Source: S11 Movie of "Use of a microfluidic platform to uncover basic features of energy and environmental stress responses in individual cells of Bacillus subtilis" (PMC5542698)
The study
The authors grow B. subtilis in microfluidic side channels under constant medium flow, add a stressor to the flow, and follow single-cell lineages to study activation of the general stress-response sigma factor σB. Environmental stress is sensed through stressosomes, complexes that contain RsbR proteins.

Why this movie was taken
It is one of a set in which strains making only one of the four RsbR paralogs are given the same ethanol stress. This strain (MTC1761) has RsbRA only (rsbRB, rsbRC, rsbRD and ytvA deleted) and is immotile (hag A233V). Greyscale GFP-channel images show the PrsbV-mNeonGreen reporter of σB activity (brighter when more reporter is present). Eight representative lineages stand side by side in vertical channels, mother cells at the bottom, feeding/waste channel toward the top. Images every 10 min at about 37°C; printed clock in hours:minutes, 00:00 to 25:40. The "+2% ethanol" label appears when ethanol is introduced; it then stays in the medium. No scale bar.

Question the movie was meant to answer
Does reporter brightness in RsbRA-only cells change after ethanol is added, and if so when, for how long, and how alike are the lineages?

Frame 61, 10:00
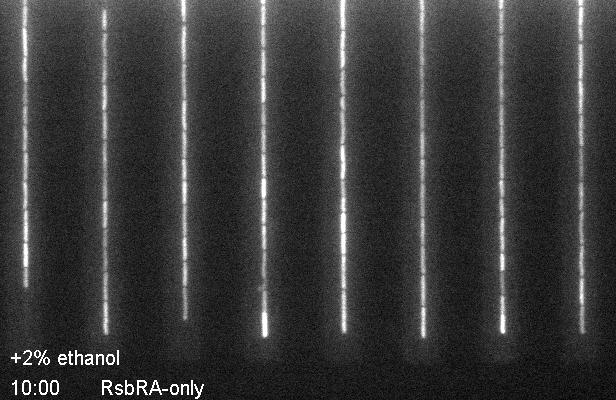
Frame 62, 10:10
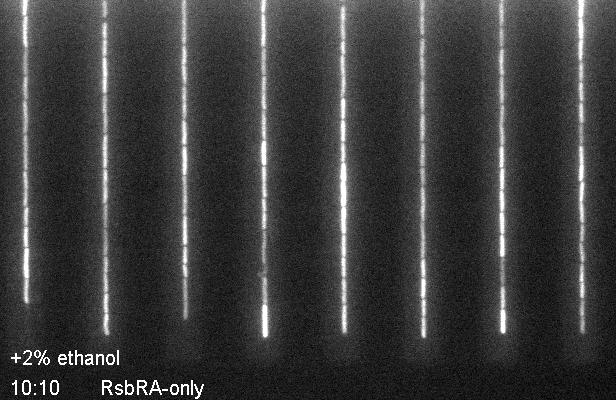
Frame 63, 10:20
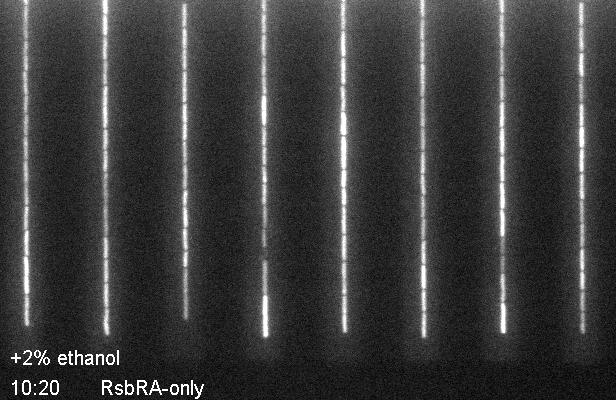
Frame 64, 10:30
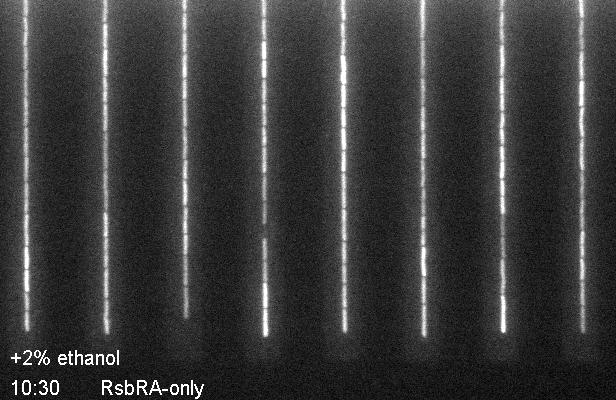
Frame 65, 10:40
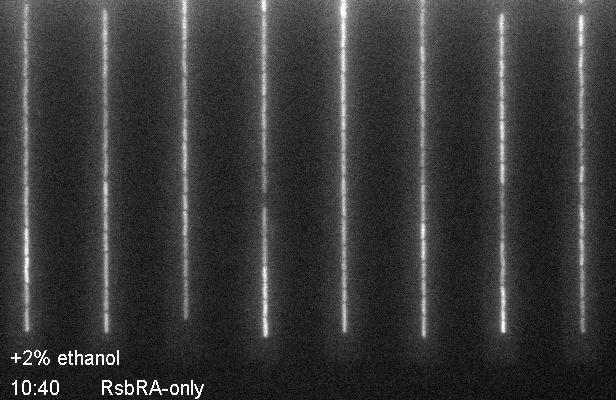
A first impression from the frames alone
Weak response is shared by a family of related cells in the same medium. Seen: at 10:00-10:10 a dim cell lies between bright neighbours in the seventh file with sharp edges; by 10:40 the dim stretch is longer, has moved outward and is still dim relative to its flanks. The third and eighth closed ends also stay dim. Inference: position cannot explain it, because brighter cells lie on both sides, including deeper in the channel. The growing stretch suggests that descendants inherit low responsiveness or a low starting stock of Rsb proteins. Simple co-inheritance of low reporter is the main alternative.

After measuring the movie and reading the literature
Dim cell family mostly reflects diluted inheritance
A bacterium that reacted weakly to alcohol left a growing dim family, but in the one family traced by hand the descendants soon made the stress reporter at their neighbours' rate, so the lasting dimness is mainly inherited lack of reporter, although a small carried-over weakness cannot be ruled out.

When ethanol reaches RsbRA-only cells they fire one brief sigma-B pulse. The first reader saw a dim cell between bright ones turn into a longer dim stretch, and suggested that descendants inherit a weak response.

Tests that remain undone or went against me come first. No second channel shows RsbRA or RsbT, so cause is untested. Sisters already separate before the pulse cannot be identified in the blurred frames, so inheritance over one division is untested. And a small after-effect may exist: 5 of 9 dim patches but 2 of 9 bright ones later produced below the median (p = 0.11), with a within-file correlation of 0.29 (p = 0.048, 46 of 102 cells traceable).

What is seen: the dim stretch is real. It grows from 25 to 88 pixels in an hour, at its neighbours' pace, becoming about four cells. At the peak it measures 118 against 187-242 beside it. The third and eighth closed ends are dim too (125 and 135 against 183-249). Before the pulse the future dim cell was ordinary. Clipping and focus shifts exist but act on all files.

I calculated new reporter made per unit length. In the one family traced by hand, production was 35 against 69-143 during the pulse, then 19 and 25 against 20-26 from frame 65. Both dim closed ends also rejoined the other files' range, the third more slowly. The bright-dim gap, corrected for stretch, stays at 102-115 for five frames, and at 69-77 in wild type, as dilution predicts. So the visible persistence is mainly low reporter being passed on and diluted, not continuing insensitivity.

Resemblance at the peak reaches the adjacent cell and no further: 0.52, then -0.09, across 102 cells. Wild type gives 0.28 and -0.11 across 99. Much of this may be single cells that divided during the pulse. Pairs with middle-aged walls still resemble each other, so a low stock shared for one division stays possible. The bright outer neighbour is a probable sister only; wall readings at frames 54-56 speak against it.

The source paper states that these spikes vary in amplitude and plots peak heights; it follows mother cells only. Curation raised its average peak. The nearest follow-up papers showed no kin comparison in the passages I read. What remains is ordinary amplitude variation plus dilution, with a short reach among neighbours in one movie and one control.

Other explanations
1. Inherited low responsiveness as the main cause for generations: about 7%. For: rho 0.29, p 0.048 and 5 of 9 v 2 of 9. Against: production recovers in the three named dim places, no second-neighbour likeness, opposite sign in wild type.
2. Low responsiveness shared for about one division (low Rsb stock split between daughters): about 35% as a contributor, compatible with the best explanation. For: both halves of the dim stretch were low; wall-age terciles give r 0.73, 0.73, 0.27 (wild type 0.90, 0.72, 0.30), so pairs with middle-aged walls still resemble each other. Deciding test: sisters already separate before onset; not possible in the blurred frames 55-59.
3. Low starting reporter: under 3% for this strain. Dim cell was ordinary; over 102 cells the pre-stress level does not predict a low peak (rho 0.02, p 0.84; with trends removed -0.24, p 0.016, the opposite direction). In wild type it does predict the peak (0.67; detrended 0.45, p 4e-6), so I do not extend this to wild type.
4. Position or ethanol delivery: under 3%; bright cells both sides.
5. Faster growth: under 2%; 0.15-0.24 per frame v 0.16-0.31 in flanks.
6. Sick cell: under 5%; it grows and divides.
7. Focus, scaling, clipping: under 2% for local contrast.
Kinship of the dim cell to its bright outer neighbour (1 of 1 case): probable sister only. The wall between them shows 0.00-0.06 dips at frames 57-60 against 0.12-0.27 for the outside walls; but at frames 54-56 the mapped place reads 0.10-0.23, which speaks against a young wall unless the mapping is off, and wall noise is 0.06-0.08.

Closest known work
Nearest: PMC5542698 (source, opened): same movie, amplitude heterogeneity of the first pulse already stated and plotted. Left as new: only the kin distance and the dilution-corrected comparison.
PMC9765535 (opened, keyword passages): same strains and method, 2% ethanol traces repeated; no kin comparison in those passages.
PMC10900884 (opened, keyword passages): sigma-B profiles and fitness; none either.
PMC10431680 (opened, passages): model of the single pulse, essentially deterministic; noise changes amplitude; no lineage comparison found.
PMC8287880 (opened, passages): sigma-V, some lineages stay off for many generations and memory of earlier stress; durable inheritance, unlike here. Its reporter decays by dilution, half-life 51 min.
PMC10359894 (search abstract only, not opened): memory of mar expression in lineages; different system.

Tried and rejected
Strain difference in memory length: raw wild-type correlations at lags 2-6 were 0.23-0.40, but vanish at lag 2 and beyond after removing file means and position trend. Complete return to a common rate: withdrawn, see rho 0.29. 'Pre-stress level predicts nothing': withdrawn; detrended rho -0.24 in this strain (increase v pre -0.21, p 0.033, partly expected from noise) and +0.45 in wild type. Wild-type peak v later production: -0.44 for pulse production (p 0.012), not significant within files (-0.21). Selecting quintiles at frame 61 instead of 62: 18.0 v 22.5, p 0.13; wild type 13.1 v 10.1, p 0.10. Automatic sister labels (0.057 v 0.146 median |dlog|): not used, they include cells undivided at onset and pulse-time frames. Reading the 10:40 step as decay: partly focus. Automatic ethanol-label detection was unreliable, found no label in three of the four comparison movies and was replaced by reading labels.

